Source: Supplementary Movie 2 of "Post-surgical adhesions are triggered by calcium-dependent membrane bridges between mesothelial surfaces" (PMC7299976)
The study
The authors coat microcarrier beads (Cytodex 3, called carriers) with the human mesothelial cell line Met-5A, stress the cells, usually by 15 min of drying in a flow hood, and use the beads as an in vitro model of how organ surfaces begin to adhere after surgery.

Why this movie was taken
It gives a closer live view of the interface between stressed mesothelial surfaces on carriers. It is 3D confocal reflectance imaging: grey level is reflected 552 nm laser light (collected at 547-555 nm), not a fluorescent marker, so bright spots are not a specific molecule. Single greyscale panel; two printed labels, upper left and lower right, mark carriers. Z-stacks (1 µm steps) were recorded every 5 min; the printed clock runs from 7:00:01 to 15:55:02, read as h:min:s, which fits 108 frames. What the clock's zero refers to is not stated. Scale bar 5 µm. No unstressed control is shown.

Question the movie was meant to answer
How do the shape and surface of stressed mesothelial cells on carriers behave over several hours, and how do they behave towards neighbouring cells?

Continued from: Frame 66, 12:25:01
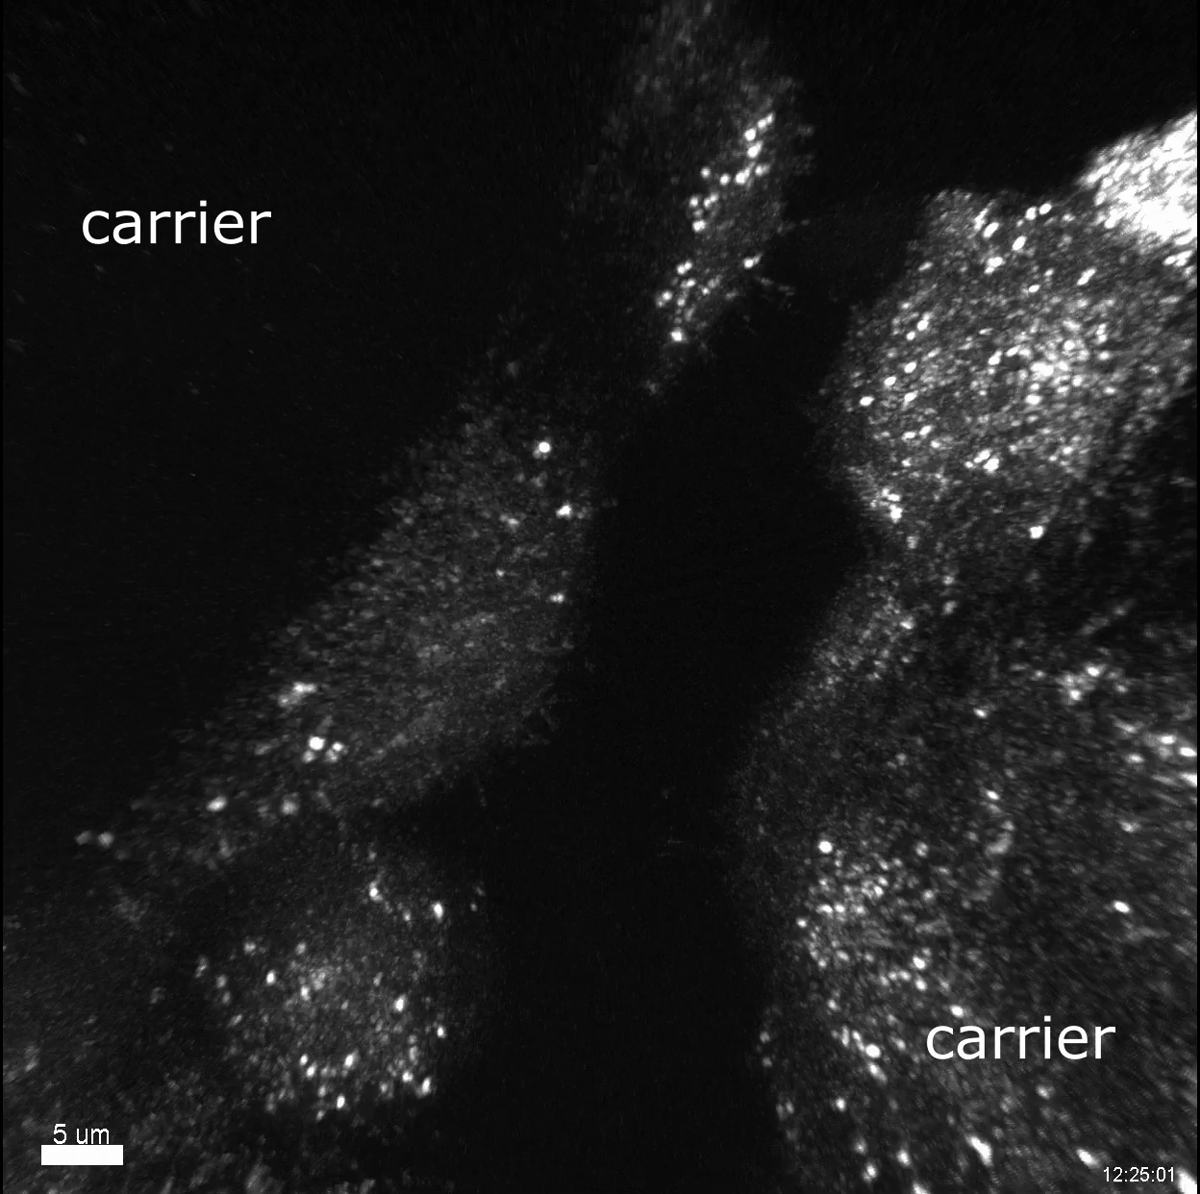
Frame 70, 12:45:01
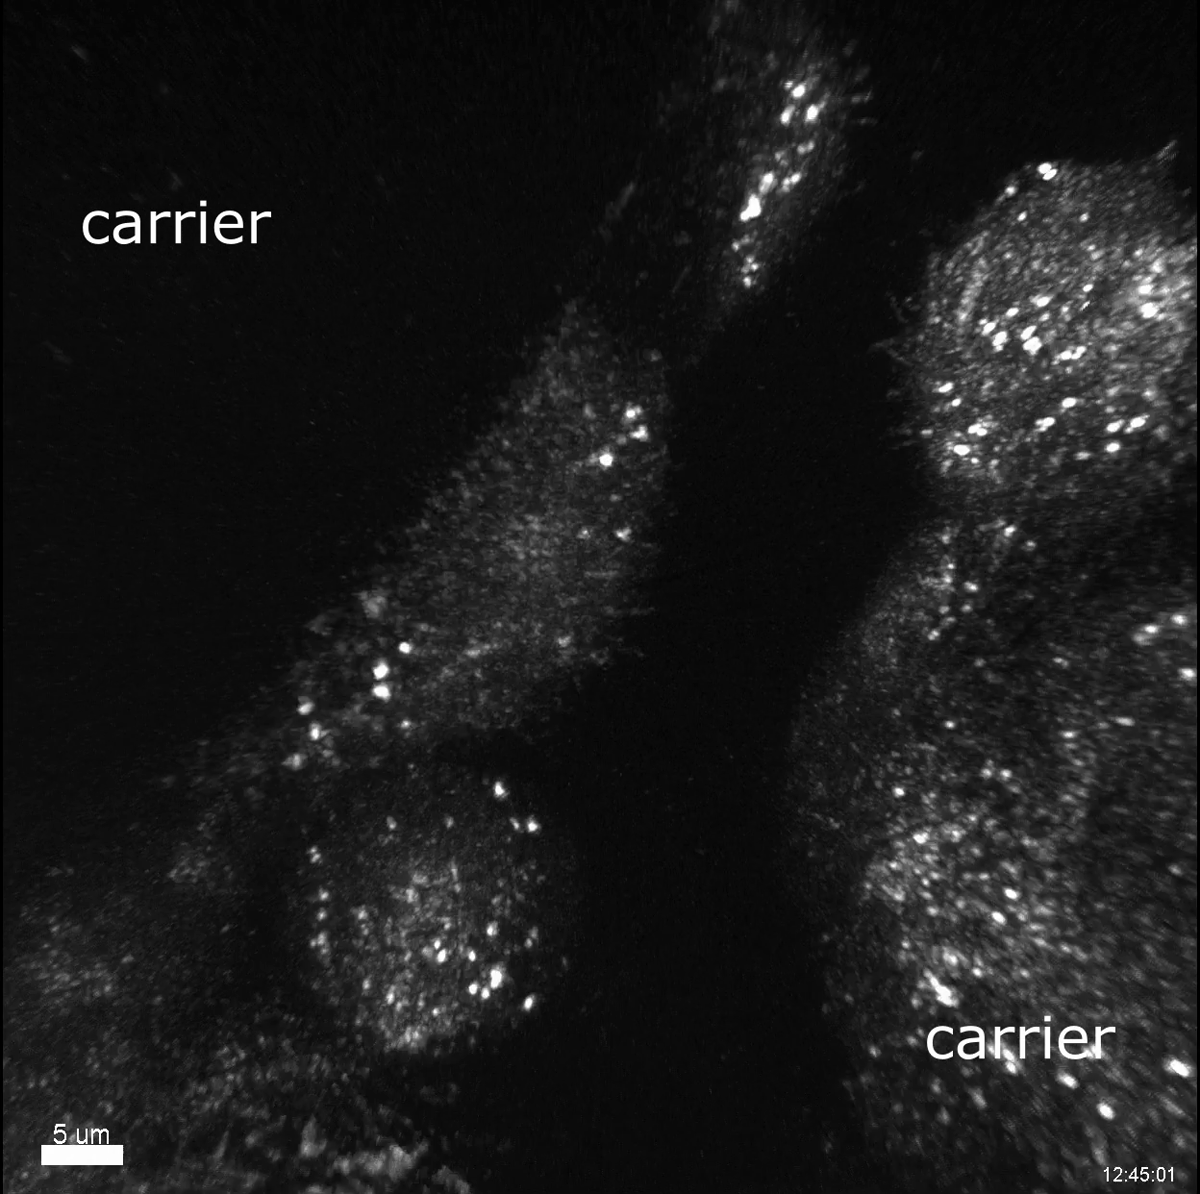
Bead rolling appears to carry both mesothelial surfaces the same way, so their approach ends without contact and partly reverses. The upper left and wedge cells advance about 4-6 µm, but the shoulder's facing rim retreats about 5 µm, so the wedge-shoulder gap widens from about 6-7 to 8 µm. The rounded cell moves farthest, about 8-9 µm, and another granular surface comes into view beyond it, as expected if more of that carrier is turning toward us.

The shoulder cell continues to renew its protrusions. Hairs fringe its upper edge at 12:30, a thread about 3-4 µm long stands off its upper corner at 12:35, few remain at 12:40, and curved or forked hairs of 2-3 µm face the gap at 12:45. None visibly crosses.

A curved band just inside its facing rim persists from 12:30, perhaps a membrane fold or cortical filament bundle. Coarse granules regroup toward mid-cell. The dense patch steadily leaves view, exposing a pointed corner, so rotation or drift out of the field is likelier than organelle dispersal.

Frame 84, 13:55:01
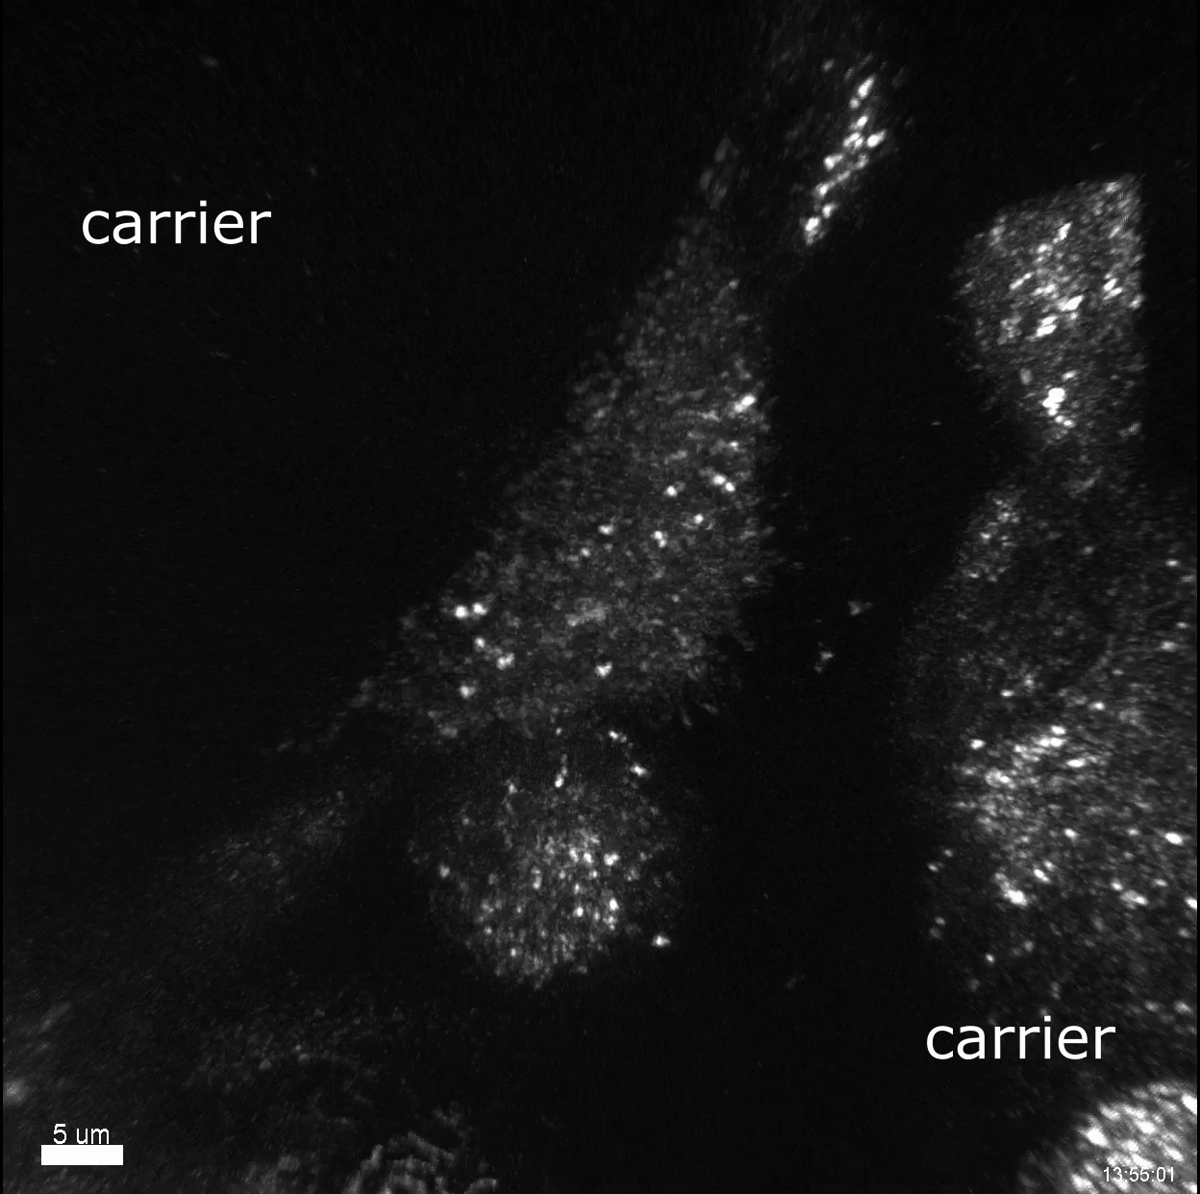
The shoulder cell loses its long protrusions, while bead rolling keeps carrying the surfaces together without adhesion. A tuft still faces the gap at 12:55 and hairs fringe the upper edge at 13:10, but by 13:20-13:30 the facing rim is much smoother, with only short hairs by 13:55. The visible body narrows from at least 17 µm to about 12 µm, but this is not evidence of contraction: its far side now ends in a ruler-straight line with a square corner, unlike any cell rim, so the border of the imaged volume is probably cutting the cell as it drifts out. The curved band inside it is gone by 13:10, so a stable filament bundle is unlikely.

The upper left cell, rounded cell and dome shift together by about 6-7 µm. A bright granular surface emerges beside the dome by 13:20, supporting rolling.

Protrusive activity is now clearer on the upper left cell: hairs of 2-3 µm at 13:10, then a shorter fringe along its rim and lower margin. The gaps stay open, about 7 µm from the wedge to the shoulder and wider from the upper left cell; specks and streaks that come and go there are probably loose debris.

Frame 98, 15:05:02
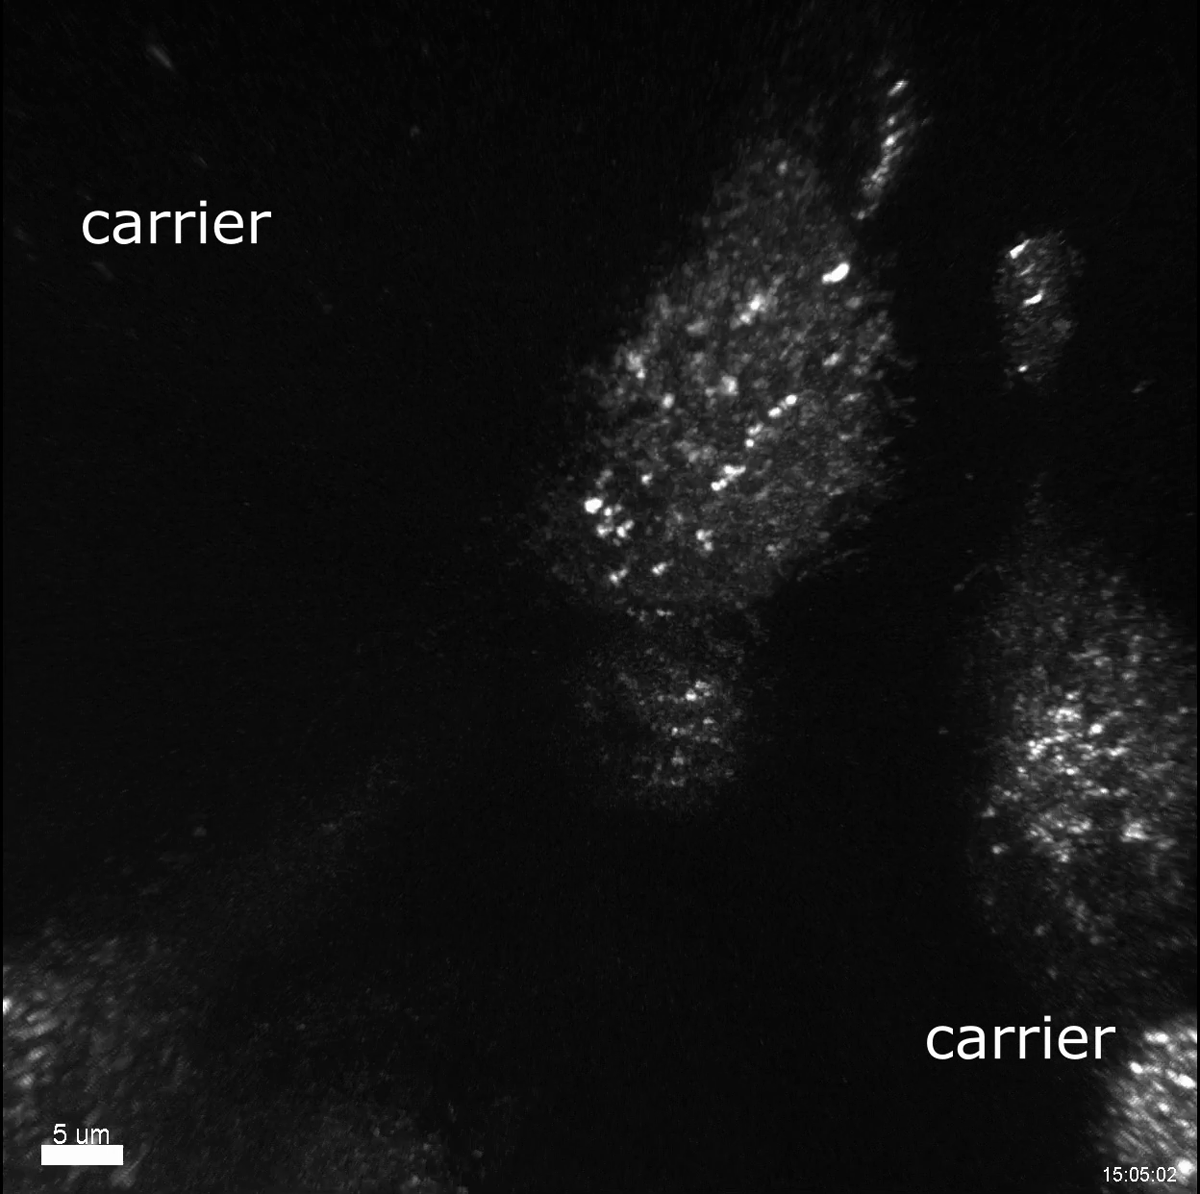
The stressed mesothelial cells are carried closer but still do not adhere. The upper left cell and rounded cell travel about 10 µm together, first mainly along the gap, then across it after about 14:30, while the dome's granules move only 2-3 µm. Bead rolling fits this better than crawling by single cells. The gap from the upper left cell to the shoulder narrows from about 12 to 5-7 µm, and then stalls, while the narrow wedge cell stays about 7-8 µm from the shoulder.

The shoulder shrinks steadily to about 5 µm wide and loses its visible join to the dome. Its far side keeps the same straight-cut edge, which moves steadily inward, so this cell is probably leaving the imaged volume rather than contracting or detaching. The rounded cell and dome shrink in view too, probably for the same reason.

The upper left cell becomes more oval by 14:30, through rounding or rotation, and keeps a changing fringe of 1-3 µm hairs on its facing rim, probably filopodia or microvilli. Inside, coarse granules line up in a slanted row from 14:20, loosen around 14:55 and partly realign; organelles on cytoskeletal tracks could do this. A 2 µm streak beside the dome joins neither cell.

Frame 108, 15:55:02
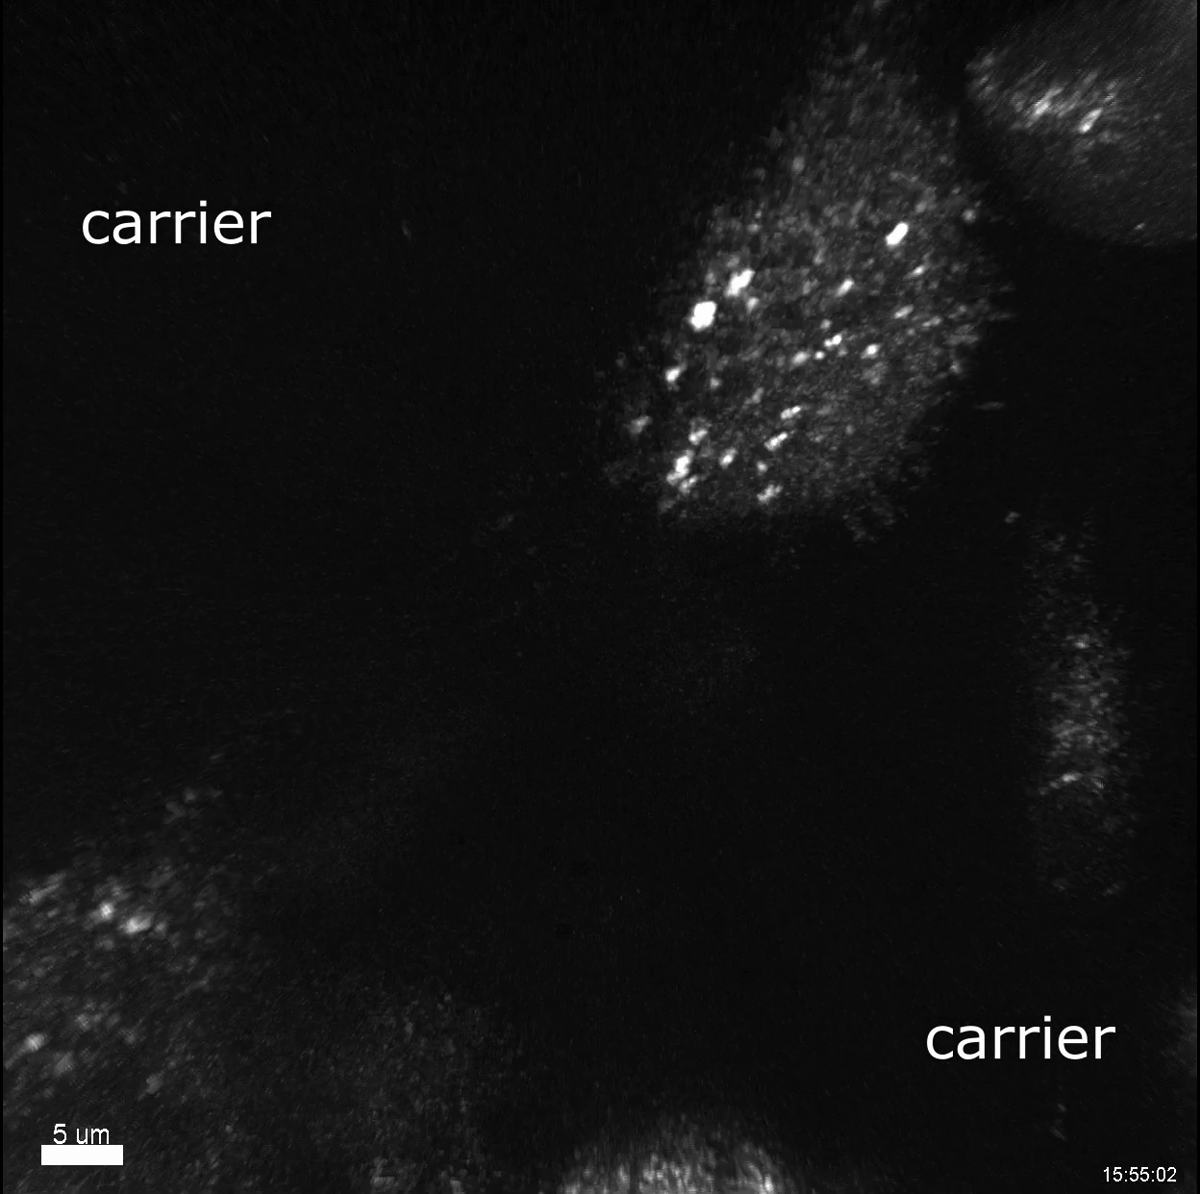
A newly arrived cell-like body comes right up against the upper left mesothelial cell, the closest approach of the movie. It first appears at 15:20, where the shoulder cell is fading from view, and fills out by 15:30. From 15:30 to 15:50 its outline touches or lies within about 1 µm of that cell, or of the last remnant of the wedge cell beside it, and around 15:30-15:35 a few of the cell's hairs reach its margin. This could be real contact, but a projected view cannot prove it.

If there is a bond, it is not visibly rigid. Between 15:30 and 15:55 the body's trailing edge travels nearly 10 µm along the gap, while the upper left cell moves only about 4 µm the same way, so the two slip past each other by roughly 5 µm. They nevertheless stay about 1 µm apart at their nearest point at 15:55. Part of the edge's motion may come from the body leaving the imaged volume. Its granular cap and smooth, dim, round margin suit a rounded cell or large bleb, perhaps loose or brought in by bead rolling.

The upper left cell keeps renewing its hairs, including a thread and a branched tuft about 3-4 µm long at 15:40-15:45; neither visibly reaches the dome. Inside it, coarse granules appear on the carrier side at 15:45, through organelle movement or tilting. The dome narrows and the rounded cell almost vanishes, probably by leaving view. Protrusions thus persist to the end without a resolved stable bridge.

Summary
Mesothelial cells normally form flat, non-stick coverings over organs. Here stressed Met-5A cells on two loose beads model opposing organ surfaces, which can adhere only if cells bridge the gap and hold. At 7:00 the cells already bulge or look round, with mostly smooth rims, and none clearly respreads later. Bead rolling probably causes much of the movement, turning cells into and out of view. A straight thread, up to about 13 µm long and perhaps a filopodium or membrane tether, lies in the gap from about 8:10 to 9:05. It never reaches the dome, and the second cell on the upper left carrier emerges near its other end. From 9:45 the shoulder cell, and from about 10:05 cells on both carriers, bear fine hairs, usually 1-4 µm long, which change between stacks as actin-supported protrusions might. Around 10:50 and 12:05, opposing tips come within roughly 4 µm. The shoulder cell's rim smooths by 13:20-13:30 as the cell drifts out of the imaged volume, while hairs become clearer on the upper left cell. From 15:30 a newly arrived body lies against that cell, or within about 1 µm of it, while slipping along it. No stable bridge is resolved.

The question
The movie answers it partly. Stressed cells stay bulging or rounded and carry short, changing protrusions for hours. Facing cells extend hairs into the gap at 10:30, a looped tuft and thread appear at 11:55, and the upper left cell remains fringed at 15:55. Companion recordings of LifeAct-labelled stressed Met-5A cells on carriers show similar hairs and branched processes containing actin, which supports the filopodia-or-microvilli reading. Hairs also grow on rims away from the nearest neighbour (11:15), so directed reaching is not shown. Neighbours approach, and a few hairs reach the late body's margin in projection at 15:30-15:35, but no lasting contact is proved; very thin bridges or contacts at another depth could be missed. Bead rotation and cells leaving the imaged volume obscure true shape change, and without an unstressed control neither rounding nor protrusion can be attributed to drying.

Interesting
First, long protrusions become conspicuous late. At 8:50 the upper left cell has a mostly smooth rim with one spike, and the dome only a fine fringe of about 1 µm; the upper left cell is fringed with longer hairs by 13:10 and at 15:55. The stress response may build over hours; moderately sure of the change, less of its cause, since rotation may expose another surface. Anchored beads with membrane and actin labels, with and without drying, would test this.

Second, close approach did not visibly lock the surfaces. The body beside the upper left cell slipped about 5 µm relative to it between 15:30 and 15:55, yet stayed within about 1 µm. A weak, sliding contact, surviving glycocalyx, or surfaces at different depths would all fit. The slip is fairly clear, the explanation a guess. Removing glycocalyx enzymatically and pressing beads together, then pulling them apart, would test it.

Third, coarse granules repeatedly regroup, including a slanted row in the upper left cell from 14:20. Microtubule transport of organelles is possible, but tilting could mimic it; confidence is low. Organelle labels and nocodazole on fixed beads would separate these.

